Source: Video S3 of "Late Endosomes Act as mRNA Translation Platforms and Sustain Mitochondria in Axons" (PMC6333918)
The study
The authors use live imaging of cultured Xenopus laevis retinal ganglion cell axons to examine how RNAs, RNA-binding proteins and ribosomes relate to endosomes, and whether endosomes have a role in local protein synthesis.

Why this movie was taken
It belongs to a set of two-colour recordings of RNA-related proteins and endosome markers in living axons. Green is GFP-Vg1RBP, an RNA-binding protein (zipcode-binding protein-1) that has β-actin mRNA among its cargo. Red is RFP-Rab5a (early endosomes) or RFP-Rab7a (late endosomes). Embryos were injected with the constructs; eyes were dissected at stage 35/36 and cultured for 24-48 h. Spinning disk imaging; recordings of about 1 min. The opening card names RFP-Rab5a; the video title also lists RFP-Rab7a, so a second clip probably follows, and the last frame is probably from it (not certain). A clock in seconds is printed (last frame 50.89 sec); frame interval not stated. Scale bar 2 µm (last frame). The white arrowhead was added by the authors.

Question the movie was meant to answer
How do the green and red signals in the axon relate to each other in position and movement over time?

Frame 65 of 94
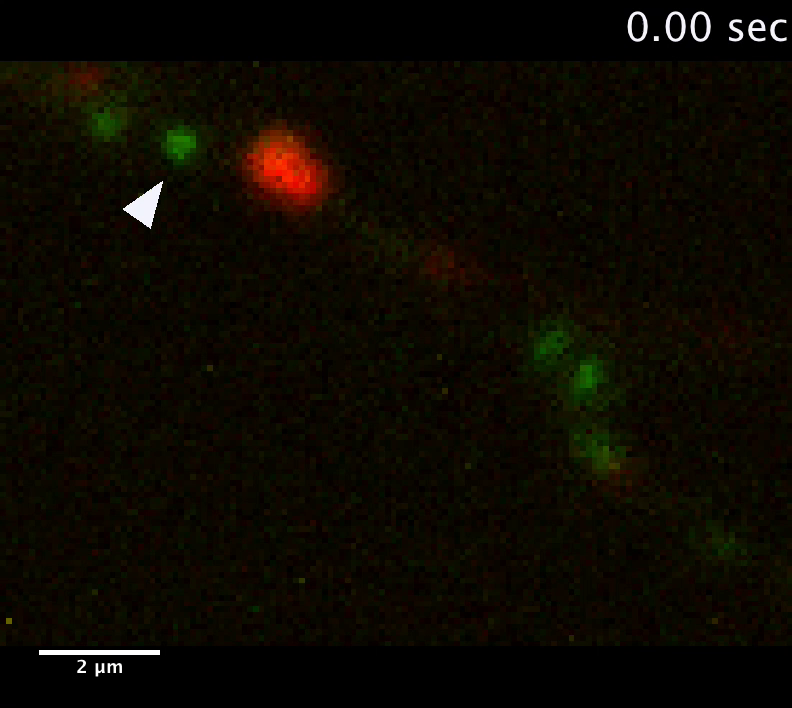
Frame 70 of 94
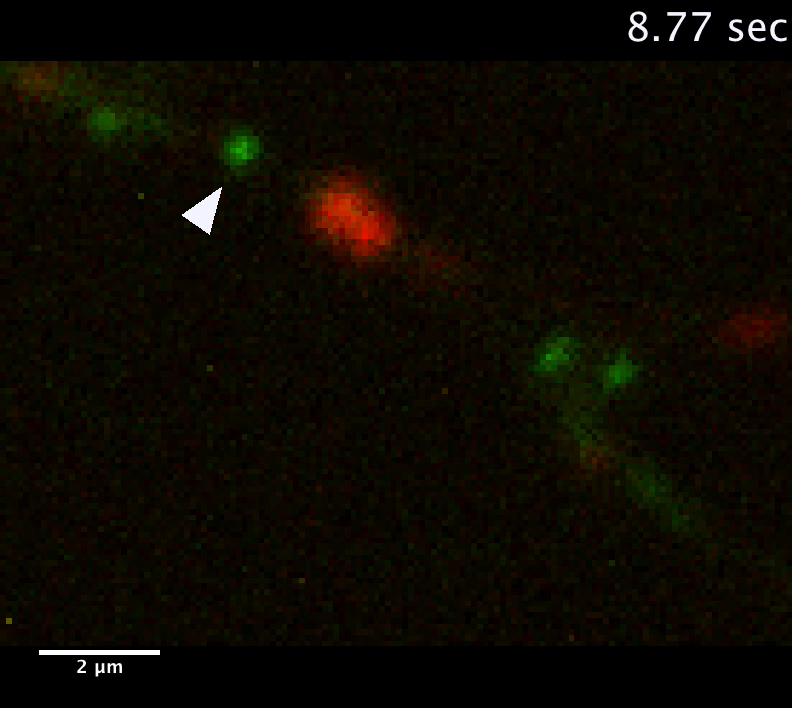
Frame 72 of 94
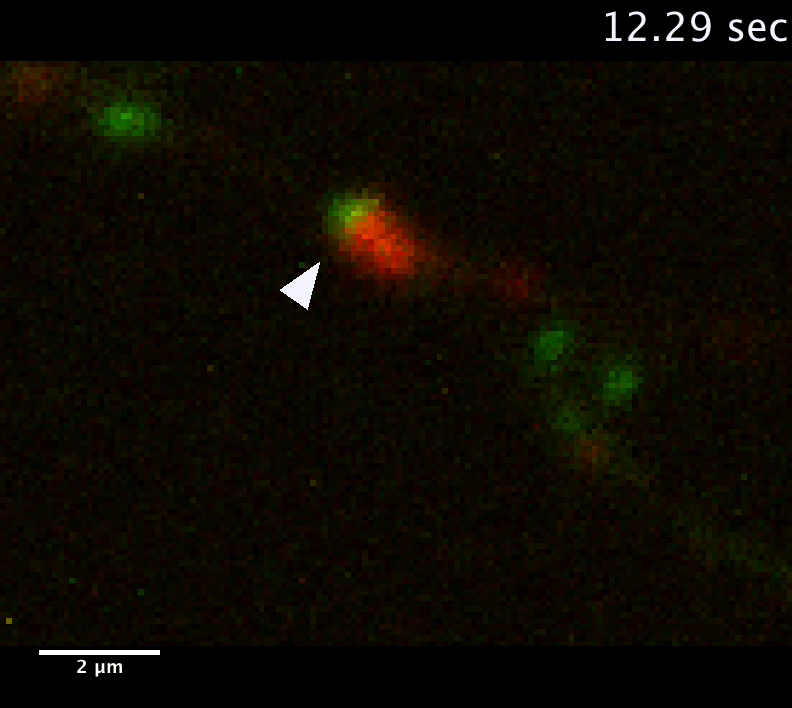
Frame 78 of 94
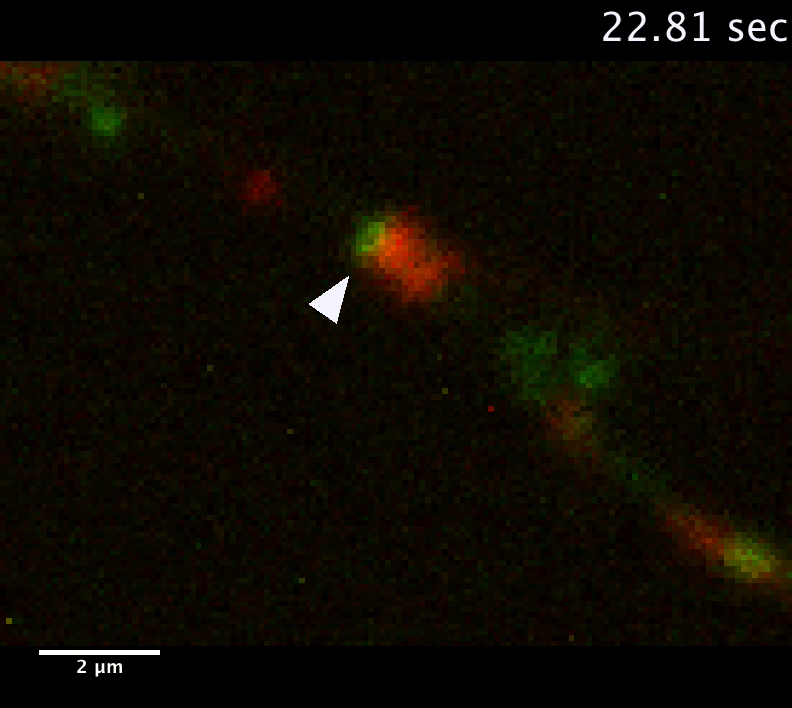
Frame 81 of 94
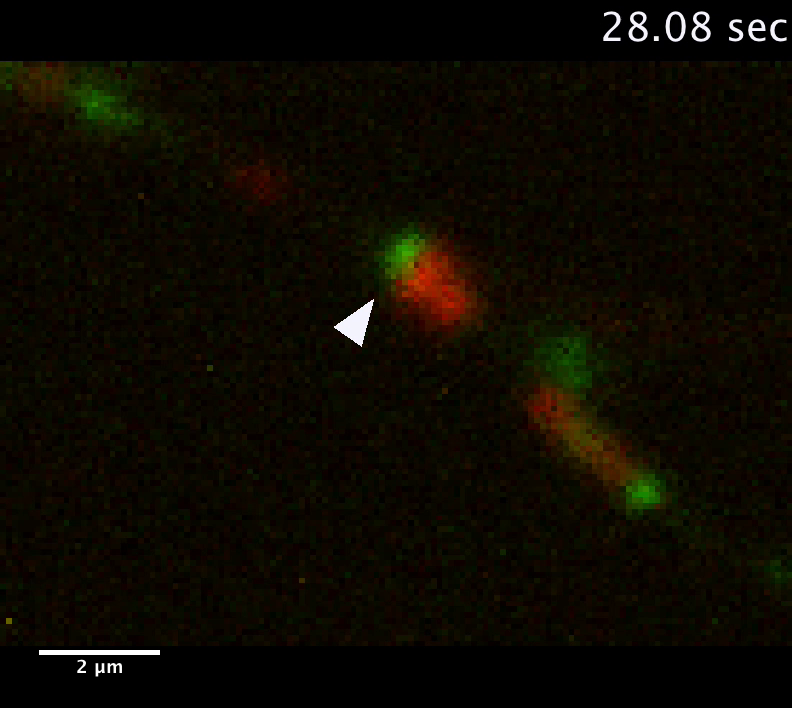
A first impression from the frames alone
A granule moves on its own, catches an endosome, then takes on its pace. Seen: the granule starts separated by a clear gap, runs near 1 µm/s while the endosome creeps, makes contact at 10.53 s, and from then on moves with it, including backwards. This is an apparent live docking event rather than a pre-existing association. Inference: granules may have their own motors and switch them off, or be overpowered, when they become passengers. Blockage behind a bulky organelle explains the slowing but not the following through reversals.

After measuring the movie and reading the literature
Protein granule catches an endosome and rides along
In one frog nerve fibre, a granule of an RNA-binding protein sits still, runs about 2.5 µm to a large late endosome and then moves with it, forwards and backwards, for 40 seconds; the authors already show this same event and sketch the idea, and the movie cannot tell being tethered from pushing against the endosome.

What cannot be settled comes first: whether the granule is tethered to the endosome or presses against it, and what its motors do. No motor is labelled, frames are 1.75 s apart, and this is one event.

The event itself is real. A Vg1RBP granule is parked about 2 µm behind a large Rab7a endosome, then covers 2.5 µm in two intervals (0.49 and 0.96 µm/s) and touches it at 10.53 s. The endosome was not merely creeping: it made jumps of 0.7 and 0.9 µm, the second just as the granule set off. For the remaining 40 s the gap is 0.77 ± 0.15 µm and step velocities correlate at r = 0.90. The granule goes the same way in 9 of 9 forward and 6 of 7 backward steps. The result survives circular shifts, removal of any step and different bleed corrections, and neighbours in the same axon do not follow.

Several measurements count against a simple passenger story. Pre-contact r is already 0.75 on five steps because both started together. The gap narrows in forward moves and the granule tends to lead, though a channel lag could cause both. In simulation a granule that always pushes forward, blocked by the endosome, reproduces the data fully; one that runs 10 s and pauses 2 s does so in 65% of runs; one as often paused as the free granule does so in 7%. So the reader's claim that blockage cannot explain reversals is wrong, but blockage needs the granule to become much more persistent on contact. I keep attachment at about 60%.

In Video S1 one Cy3-RNA granule came within about 1.5 µm of a Rab7a endosome, was left behind, caught up and then rode in front (r = 0.73 per step). This favours attachment, with the granule's identity during the pass resting on the authors' arrowhead. In the Rab5a clip one granule joins and later leaves. Of these three followed granules, two stay and one departs; only the focal one has clear, large reversals.

The authors have this already. Figure 2E shows the same event and kymograph; Figure S2E draws fast transport followed by association with an endosome; the text says granules join, associate and dissociate, and are slower when associated. Figure S3A supports binding. Liao 2019 provides a tether for lysosome-riding granules, and a review calls on- and off-loading frequent. What I add is measurement of one event, not new biology.

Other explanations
1. Forward-driven granule pressed against a bulky endosome, about 27%. For: the simulation reproduces r and gap when it runs all or most of the time; it explains being pushed back and the gap narrowing; no forward endosome step (maximum 0.75 µm/s) outran its free speed of 0.96. The first reader's statement that blockage cannot explain following through reversals is wrong. Against: needs a change from mostly parked to nearly always driven on contact; mmc1 front-riding granule (another axon and label).
2. Both moved by a shared track or local cytoskeleton, about 6%. For: joint start at frames 69-70 before contact. Against: neighbours still, no co-movement at 67-68.
3. Granule on an unlabelled vesicle that docks or fuses, about 5%. Not testable here; green stays a distinct spot.
4. Chance or bleed-through, about 2%. Against: circular shifts, bleed tests, spot present before contact.

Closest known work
Nearest: PMC6333918 (the source, opened): same event in Figure 2E and scheme in Figure S2E; only the per-event measurement is missing.
PMC6890474 (Liao 2019, passages opened): RNA granules co-traffic with LAMP1 lysosomes in rat axons, with ANXA11 as tether; same idea, other label and species.
PMC6882739 (review, passages opened): on- and off-loading of RNPs seen live and frequent (citing Higuchi 2014, Cioni 2019, Liao 2019); RBP-motor binding described; endosomes appear dispensable for RNP transport in this system.
PMC10477965 (review, passages opened): mRNP hitchhiking on endolysosomes.
PMC8594469 (abstract only): single mRNAs carried by KIF1C.
Left as new: nothing biological; only numbers for one event.

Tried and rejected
Drift: rejected by neighbours. Bleed-through: rejected over four bleed values. Spliced or repeated frames: none in the clip; red saturates partly at frames 85-92. Single large step driving the result: rejected. Simple permutation p: withdrawn as too optimistic. Tow versus push from gap and velocity, and from simulation: undecided. My earlier reading of mmc1 frames 256-282 as proof that contact alone does not couple is withdrawn: the granule was about 1.5 µm from the endosome centre, not shown to touch. Other mmc1 granules were seen in the kymograph but not analysed. A green spot joining the endosome at frames 84-85 could not be tracked. mmc4 and mmc5 not opened.

